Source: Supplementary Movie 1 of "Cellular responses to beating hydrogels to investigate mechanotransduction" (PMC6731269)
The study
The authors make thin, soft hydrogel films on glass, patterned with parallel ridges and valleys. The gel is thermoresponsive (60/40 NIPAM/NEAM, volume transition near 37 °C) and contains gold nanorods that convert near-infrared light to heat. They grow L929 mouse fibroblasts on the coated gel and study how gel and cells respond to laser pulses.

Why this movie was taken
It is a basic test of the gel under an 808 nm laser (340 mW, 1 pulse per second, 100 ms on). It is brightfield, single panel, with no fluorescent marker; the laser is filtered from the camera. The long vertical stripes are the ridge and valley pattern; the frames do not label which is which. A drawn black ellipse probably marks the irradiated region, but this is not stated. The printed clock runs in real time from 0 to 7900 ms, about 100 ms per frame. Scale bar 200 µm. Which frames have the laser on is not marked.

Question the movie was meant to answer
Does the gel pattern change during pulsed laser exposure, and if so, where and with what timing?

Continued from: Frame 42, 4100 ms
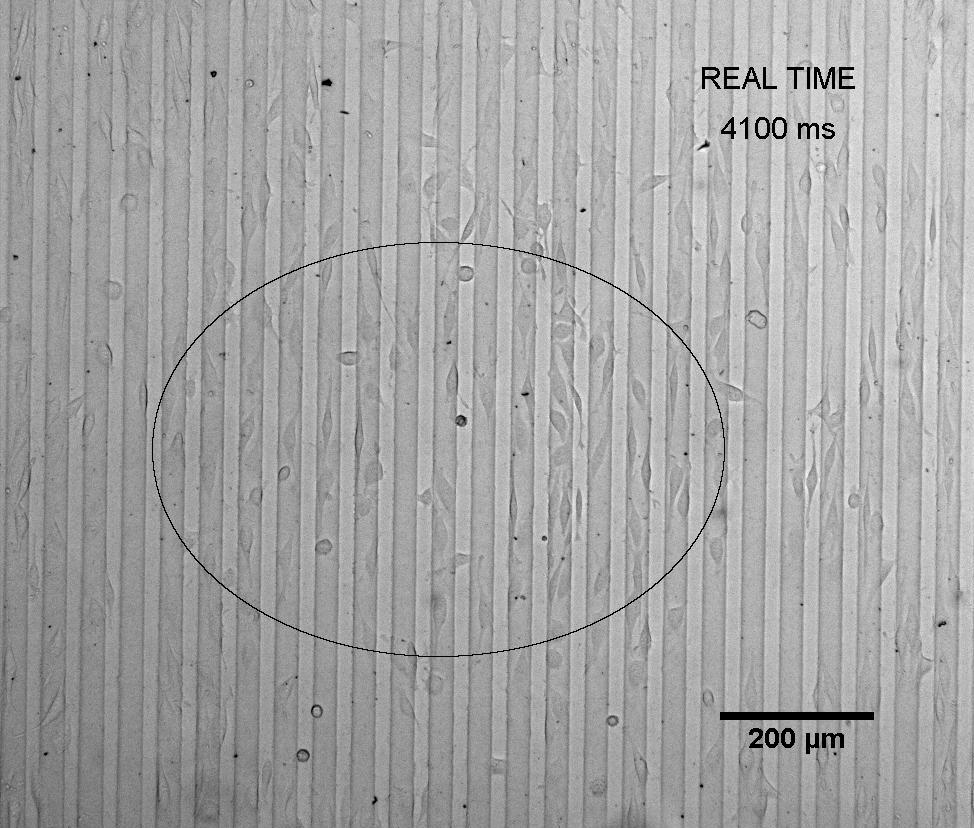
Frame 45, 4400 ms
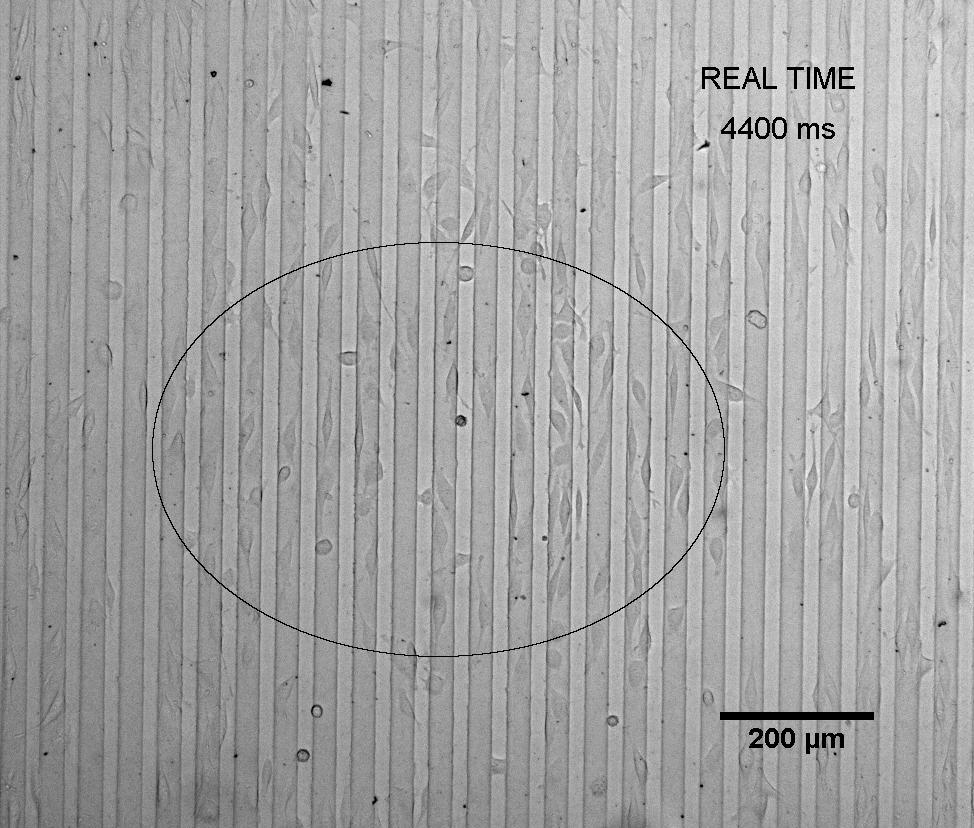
The gel has probably responded to a fifth pulse, again on the one-second schedule. Its ridge and valley borders stay soft through 4300 ms, then turn dark and crisp by 4400 ms, most strongly inside the ellipse.

In each earlier cycle the response rose within one frame but took about 200 ms to fall to a third. That asymmetry fits nanorods heating the network from within during the pulse, followed by passive cooling and water uptake. Warm medium also heats faster than it cools, so refraction is not excluded.

Borders about 200 µm outside the ellipse sharpen more weakly in the same frame. Some heating there is therefore prompt, probably from the beam's edge or heat spreading within the pulse, even though gel there has recovered later in earlier cycles. Fibroblasts keep their positions, processes and contrast, and the band spacing is unchanged. The similar fifth response shows no obvious fatigue of the gel or accumulating strain on its cells.

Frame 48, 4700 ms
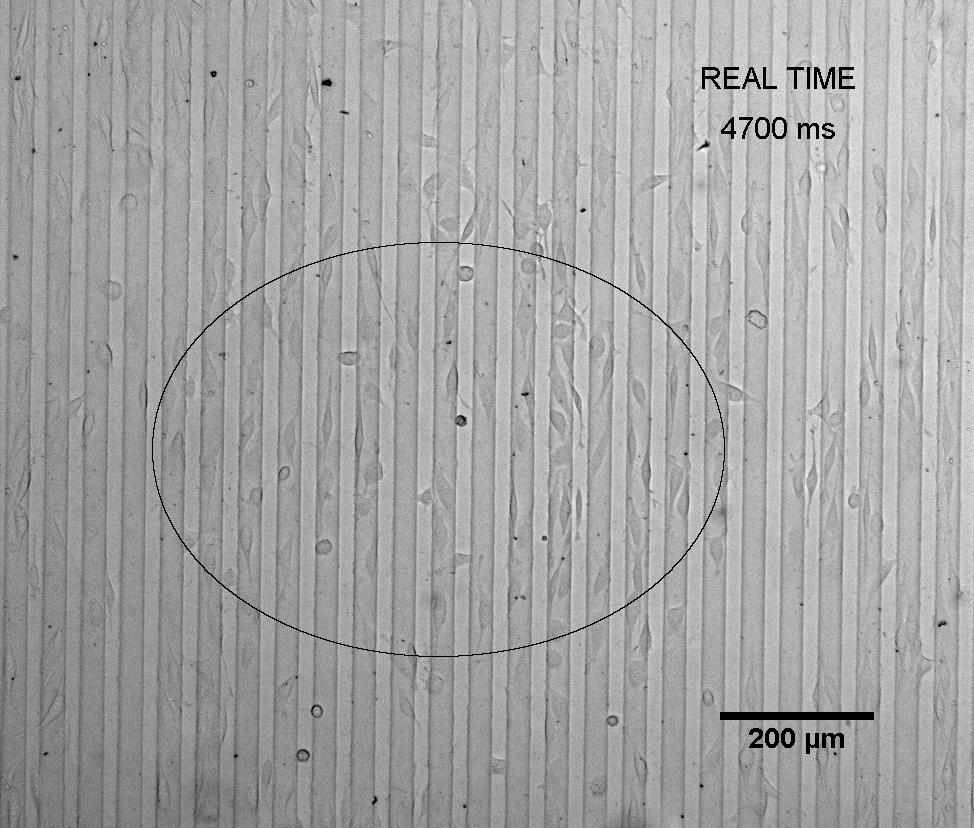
The gel has probably recovered most of the way from its fifth pulse, and this cycle shows the decay in steps. Its ridge and valley borders inside the ellipse are darkest at 4400 ms, keep about 70% of the added darkness at 4500 ms, a third at 4600 ms and a fifth at 4700 ms. Recovery is therefore still under way here.

Scaling from a 0.84 µm film of similar gel that reswelled in about 5 ms [PMC9059119], water could re-enter only about 5 µm in 200 ms, enough for a thin film or its surface layer. A warm water layer up to roughly 200 µm thick would also cool over a few hundred milliseconds, so the decay rate does not separate reswelling from refraction.

Gel beside the ellipse behaves differently: it is as dark at 4500 ms as at 4400 ms or darker, and falls to about half or less of its response only by 4700 ms. This lag suggests that heat spreads outward after the pulse. The fibroblasts keep their positions, outlines and fine processes, without retracting.

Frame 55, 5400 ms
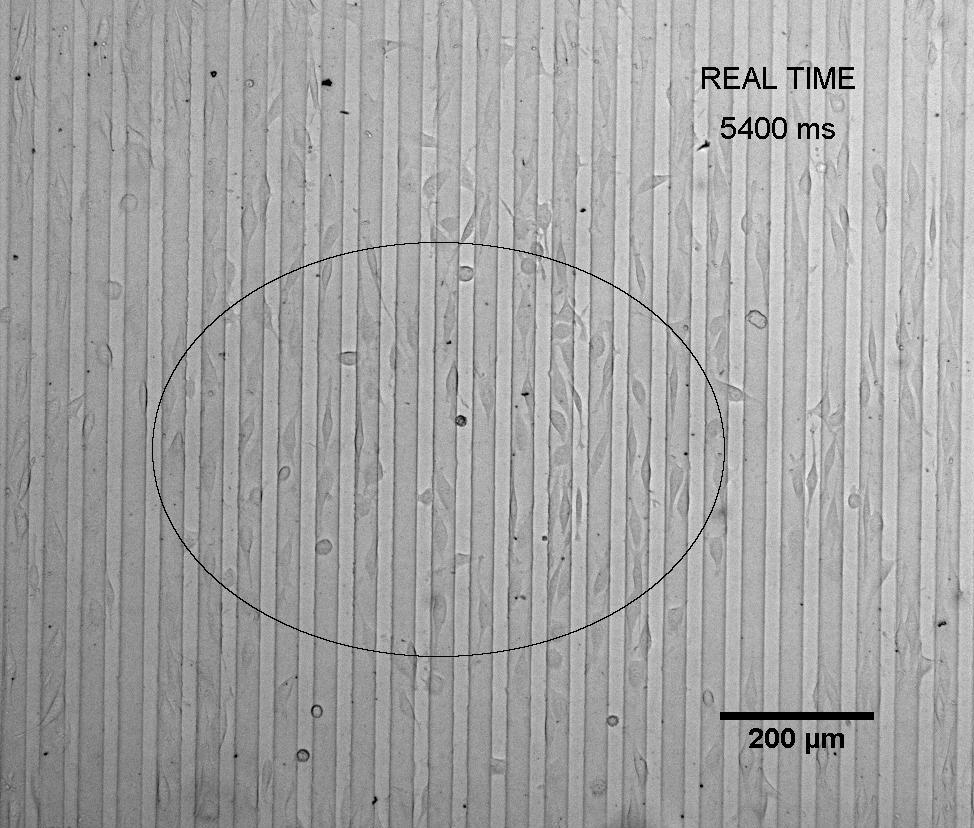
The gel has probably responded to a sixth pulse, after completing its recovery from the fifth. Its ridge and valley borders still shed the last fifth of their darkening between 4700 and about 5100 ms, hold level to 5300 ms, then turn dark and crisp by 5400 ms, most strongly inside the ellipse. Heat or water imbalance therefore lingers for about half a second, but each pulse probably starts from nearly the same gel state.

Outside the ellipse, borders sharpen weakly while a dark particle beside them keeps its outline. That makes a whole-image focus change less likely, unless the particle lies at another depth, and favours weak heating there by spreading heat or the beam's edge. It does not separate shrinkage from refraction by warm water.

Fibroblasts within the bands in the ellipse keep their contrast, and they and the round cells keep their positions. Six responses have caused no visible retraction or detachment.

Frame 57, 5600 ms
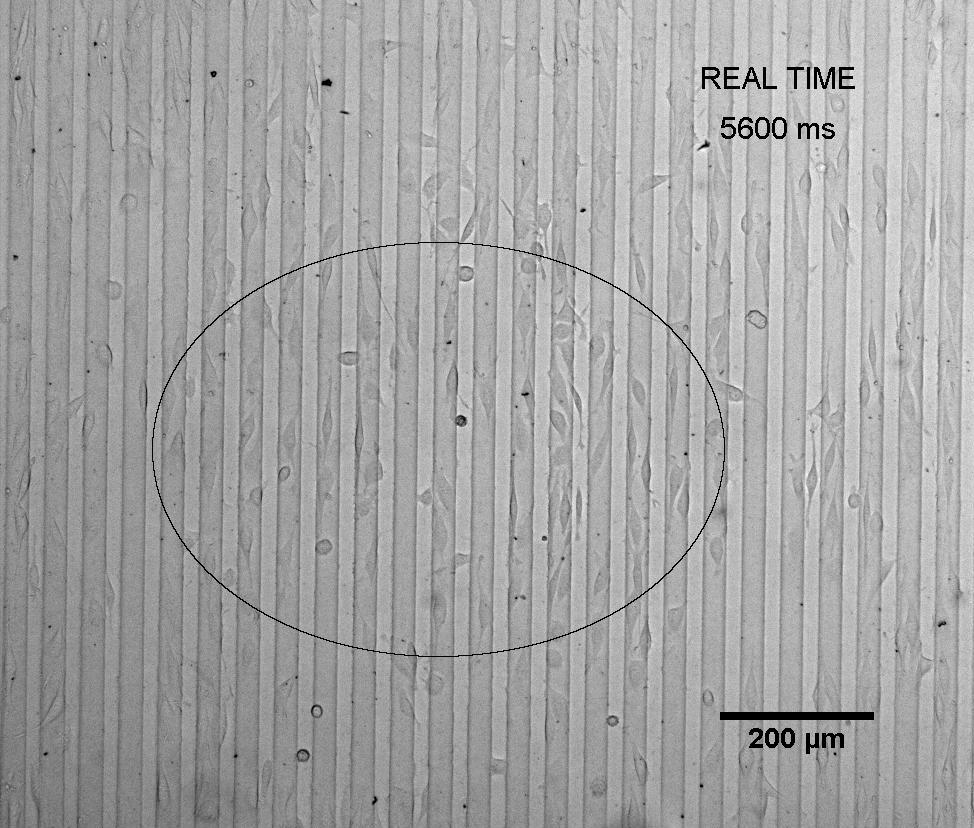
The gel has probably recovered about two thirds of the way from its sixth pulse, following the same course as the fifth. Its ridge and valley borders inside the ellipse are crisp at 5400 ms, keep about 70% of the added darkness at 5500 ms and about a third at 5600 ms. That repeatability suggests the heated network cools and takes back similar amounts of water each cycle, if it is indeed shrinking.

A dark round cell inside the ellipse barely changes, and neither do the flat fibroblasts lying within the bands, while the borders around them do. This favours a change at the gel's sloping walls over warm water blurring or defocusing everything seen through it. A change in refractive index across the walls would still be confined to them, so it does not prove movement.

Gel beyond the ellipse stays raised in contrast for longer, still above half of its weaker response beside an unchanged dark particle, again arguing against a whole-image focus shift. The fibroblasts keep their positions and processes, with no visible retraction.

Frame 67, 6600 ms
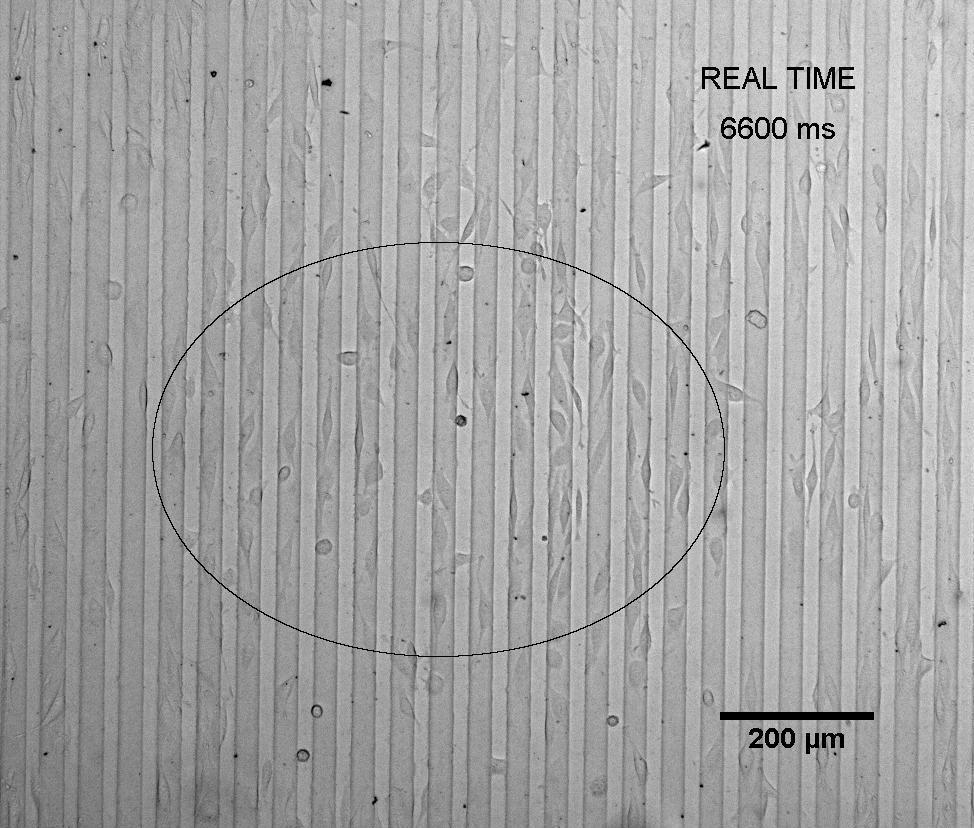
The gel has probably given a seventh response and recovered about two thirds of the way from it. Its ridge and valley borders finish softening from 5800 to about 6100 ms, hold through 6300 ms, turn dark and crisp inside the ellipse by 6400 ms, and keep about a third of that darkening at 6600 ms.

At 5600 and 6600 ms the gel is at the same point in two successive cycles, about 200 ms after onset, and the borders and attached fibroblasts look nearly identical. Little heat or water imbalance therefore seems to carry over between pulses: with the laser on only a tenth of the time, the glass and medium probably remove each pulse's heat before the next. This strengthens reversibility but still does not separate shrinkage from refraction by warm water.

The spindle fibroblasts keep their positions and processes. Actomyosin contraction in fibroblasts usually takes seconds to minutes to reshape a cell, and brightfield cannot show calcium signals, so unchanged outlines do not mean the cells sense nothing.

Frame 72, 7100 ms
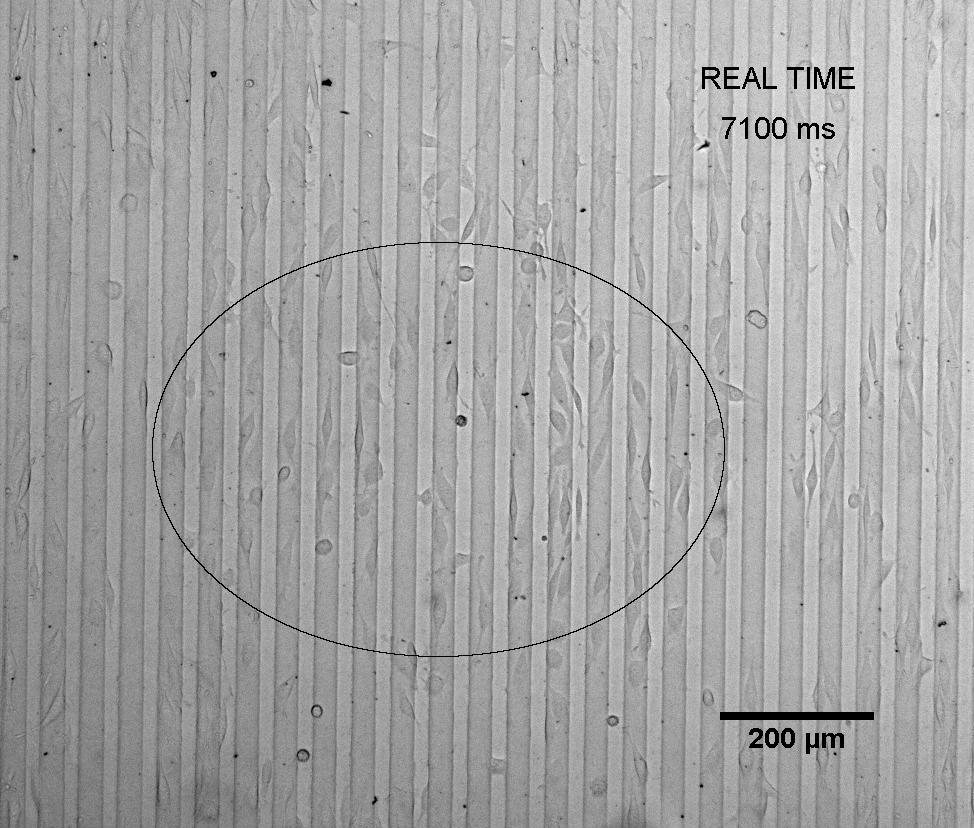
The gel is finishing its recovery between its seventh and eighth pulses. Its ridge and valley borders inside the ellipse go from about a third of their peak darkening at 6600 ms to a tenth at 6800 ms and to rest level by 7100 ms, with no new sharpening, as expected if the next pulse comes near 7400 ms. Without heating, the network probably falls back below its transition and swells again.

Beyond the ellipse the borders also keep softening, and more slowly: about a quarter of the weaker response there is still present near 6800 ms, while a dark particle nearby keeps its outline. Residual heat leaving, heat arriving from the centre, or water re-entering the gel could each delay it. All of this decay is over before the next pulse is due, so the gel has time to reset.

The fibroblasts keep their positions and processes, and the bands their spacing, so this rest phase shows no delayed retraction after seven responses.

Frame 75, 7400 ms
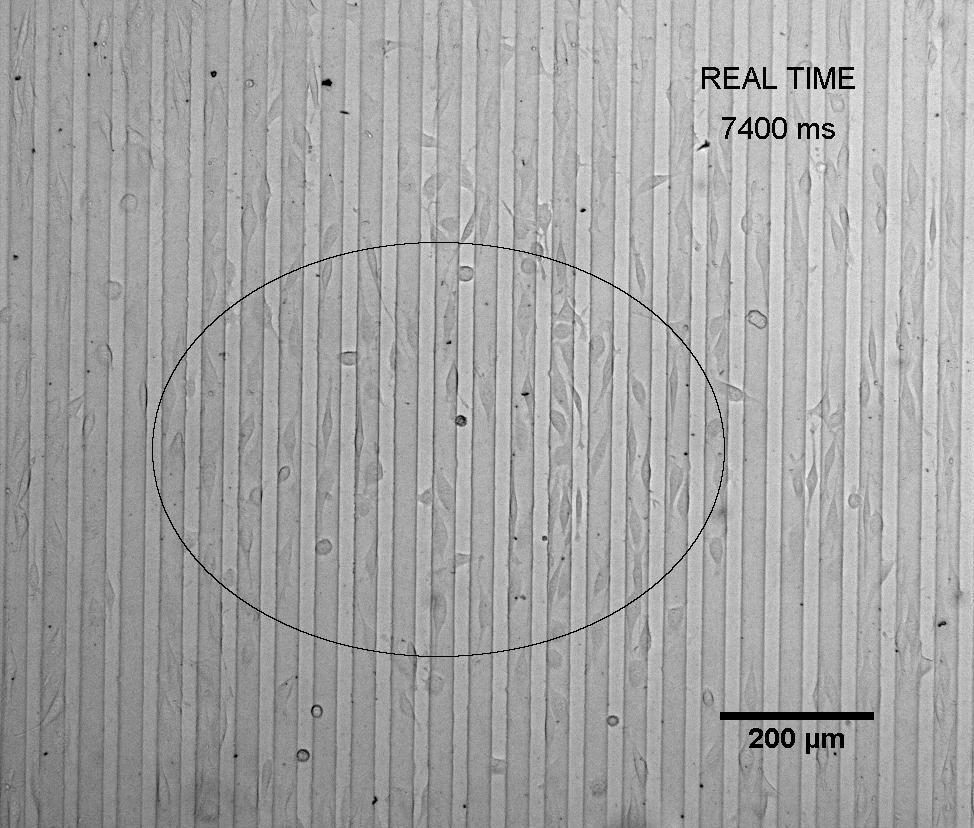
The gel has probably responded to an eighth pulse, at the predicted time. Its ridge and valley borders inside the ellipse stay soft through 7300 ms, then turn dark and crisp by 7400 ms, within a few percent of their first response. The material therefore shows no obvious fatigue, and residual heat has not visibly weakened or advanced its response.

Along individual ridge walls, the darkening is strongest toward the middle of the ellipse, falls to half about 150 to 200 µm away and fades further past the edge. Such a gradient fits nanorods heating the network most where the beam is strongest, and a uniform focus change would not produce it. Warm water would follow the same gradient, so shrinkage remains unproven.

The fibroblasts keep their positions and processes, and the bands their spacing, so there is still no visible retraction or lasting sideways strain.

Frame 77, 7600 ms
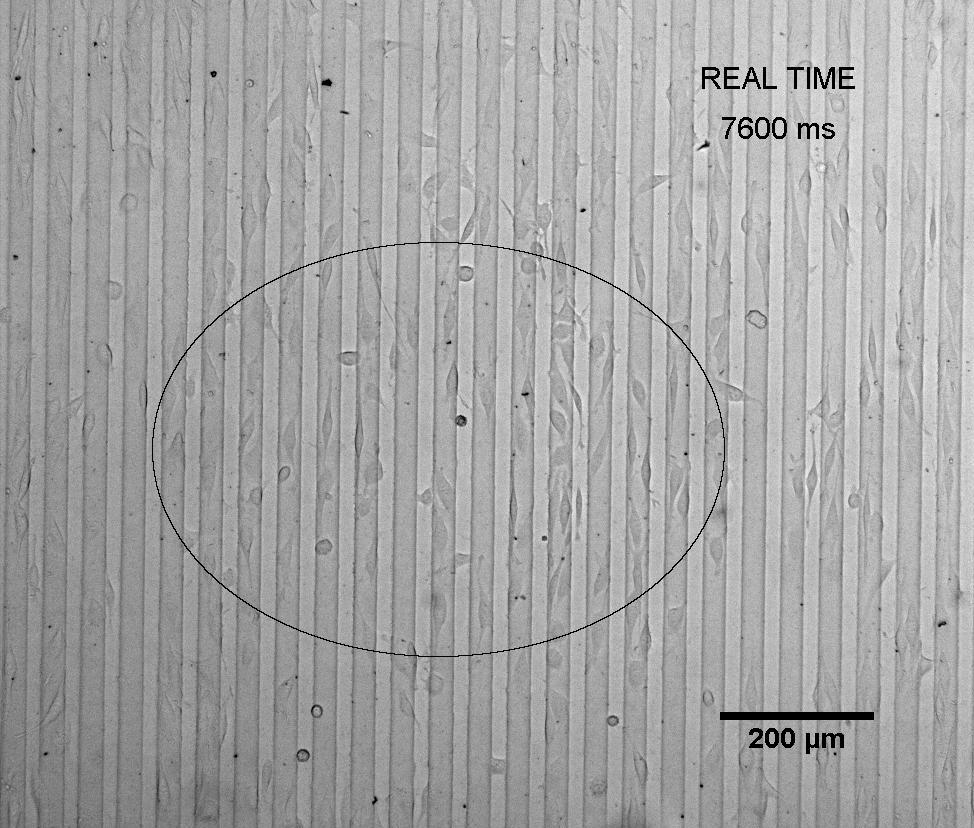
The gel has probably recovered about two thirds of the way from its eighth pulse, on the same course as before. Its ridge and valley borders inside the ellipse are dark and crisp at 7400 ms, keep about 70% of the added darkness at 7500 ms and about a third at 7600 ms. The pulse lasts about one frame and its end is unmarked, so the laser may still have been heating the nanorods for part of the first 100 ms; cooling and any water uptake could therefore be faster than these frames suggest.

Beyond the ellipse, the borders fade later than at the centre beside an unchanged dark particle, so the weaker response there lags before it reverses. The fibroblasts keep their positions and processes, with no visible retraction after eight pulses.

The response is clearly laser-timed and reversible, but whether the network shrinks is still open. A nanorod gel that heats equally but lacks the thermal transition would test this, because only the warm-water effect should remain.

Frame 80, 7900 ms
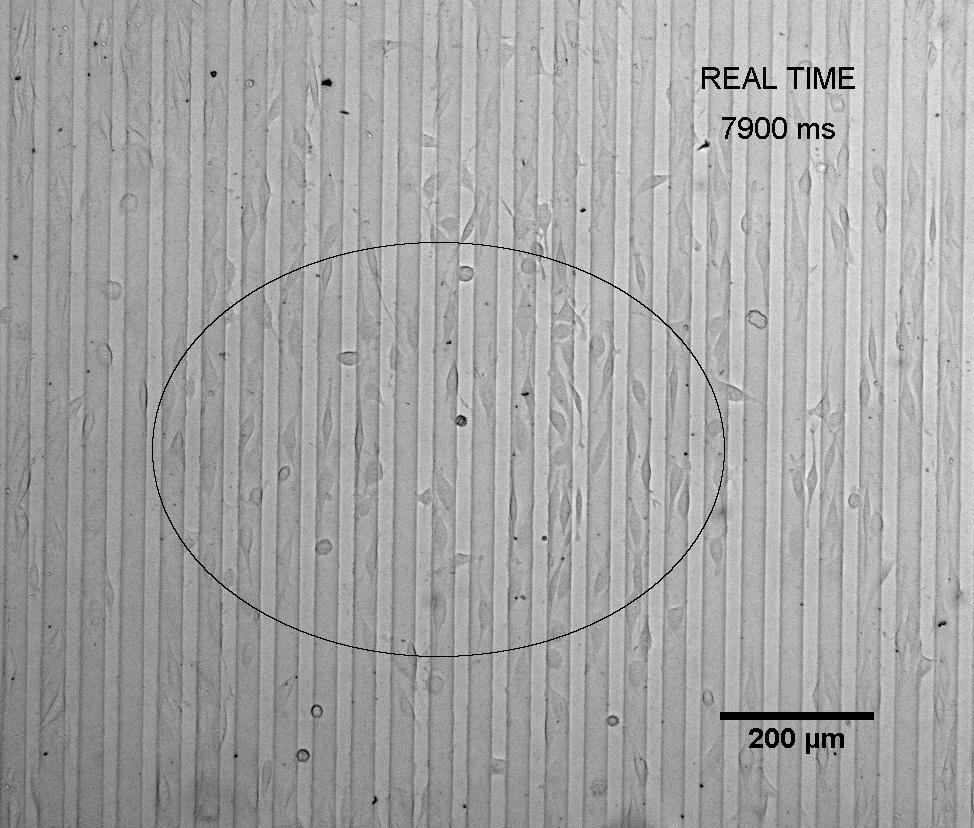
The gel is resting after its eighth pulse, with nearly all of its recovery complete. Its ridge and valley borders inside the ellipse fall from about a third of their peak darkening at 7600 ms to under a tenth at 7900 ms, and no ninth response appears, as expected if the next is due near 8400 ms.

Beyond the ellipse the borders soften more slowly, while a dark particle beside them keeps its outline. This repeats in each cycle and supports delayed recovery there, perhaps as heat spreads outward and dissipates or water re-enters the gel.

Over the movie, the gel's optical response begins at 400 ms and repeats every second, is strongest inside the ellipse, falls to about a third within 200 ms and is essentially gone by 600 to 700 ms. Pulsed shrinkage and reswelling is the likeliest cause, though brightfield cannot exclude refraction by warm water. The fibroblasts show no visible retraction or detachment in these eight seconds; slower or molecular responses would go unseen.

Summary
The system couples a thin, light-heated gel to the fibroblasts attached to it. Nanorods absorb near-infrared light and warm the NIPAM/NEAM network, which above about 37 °C should release water and shrink, then cool into glass and medium and reswell. Over the movie the gel responded eight times, with its ridge and valley borders turning dark and crisp at 400 ms and then every second until 7400 ms. Each response rose within one frame and was strongest inside the ellipse. There it kept about 70% of its peak after 100 ms, a third after 200 ms and a tenth after 400 ms, and was essentially gone by 600 to 700 ms. Gel outside responded more weakly and faded later. The eight responses differ by only a few percent and the borders return to nearly the same level before each pulse, so neither gel fatigue nor lasting sideways strain is visible. Fibroblasts kept their positions, processes and contrast throughout. Pulsed shrinkage is the likeliest cause, though refraction by warm water could contribute or mimic it.

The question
The movie answers this partly. It clearly shows that the pattern's appearance changes during pulsed exposure: border contrast rises at 400, 1400, 2400, 3400, 4400, 5400, 6400 and 7400 ms, matching the one-second pulse rate. The change is centred on the ellipse, falls to half about 150 to 200 µm from its middle along the ridge walls, and still reaches gel about 200 µm outside. Recovery is best seen from 4400 to 4700 ms and 5400 to 5600 ms. The movie does not establish how far the gel contracts: stripe spacing stays constant, any change in band width is no more than about 1 µm and cannot be told from the changing shape of the border lines, brightfield does not measure height, and laser-on frames are unmarked. Sampling at 100 ms also hides the exact onset.

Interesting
First, most spindle fibroblasts lie along the stripes, mainly on the broader, darker bands, where they cover roughly twice as much of the surface as on the lighter ones. They may prefer one height, stiffness or coating density. I am confident of the alignment and fairly confident of the preference, but not of its cause. Confocal height maps and labelled coating would test it.

Second, gel outside the ellipse responds weakly and lags: beside and above the ellipse the borders are as dark or darker 100 ms after onset, when the centre has already lost a third. Heat spreading from the centre is a likely reason, with a prompt part perhaps from the beam's edge, so neighbouring cells may be warmed later than irradiated ones. The lag is fairly clear; its cause is less certain. Beam profiling, a temperature-sensitive dye and millisecond imaging of beads in the gel would separate these, and a nanorod gel lacking the transition would isolate refraction.

Third, the borders darken by about half with each pulse, yet flat fibroblasts between them and a dark round cell barely change. The response may be concentrated at the sloping walls, where a change of steepness, gel density or refractive index shows most, while cells on flat gel are moved too little to defocus. Confidence in the contrast is good, in the mechanism low. Fast confocal imaging of labelled membranes and gel beads would test this; calcium imaging would show whether unretracted cells still sense the pulses.

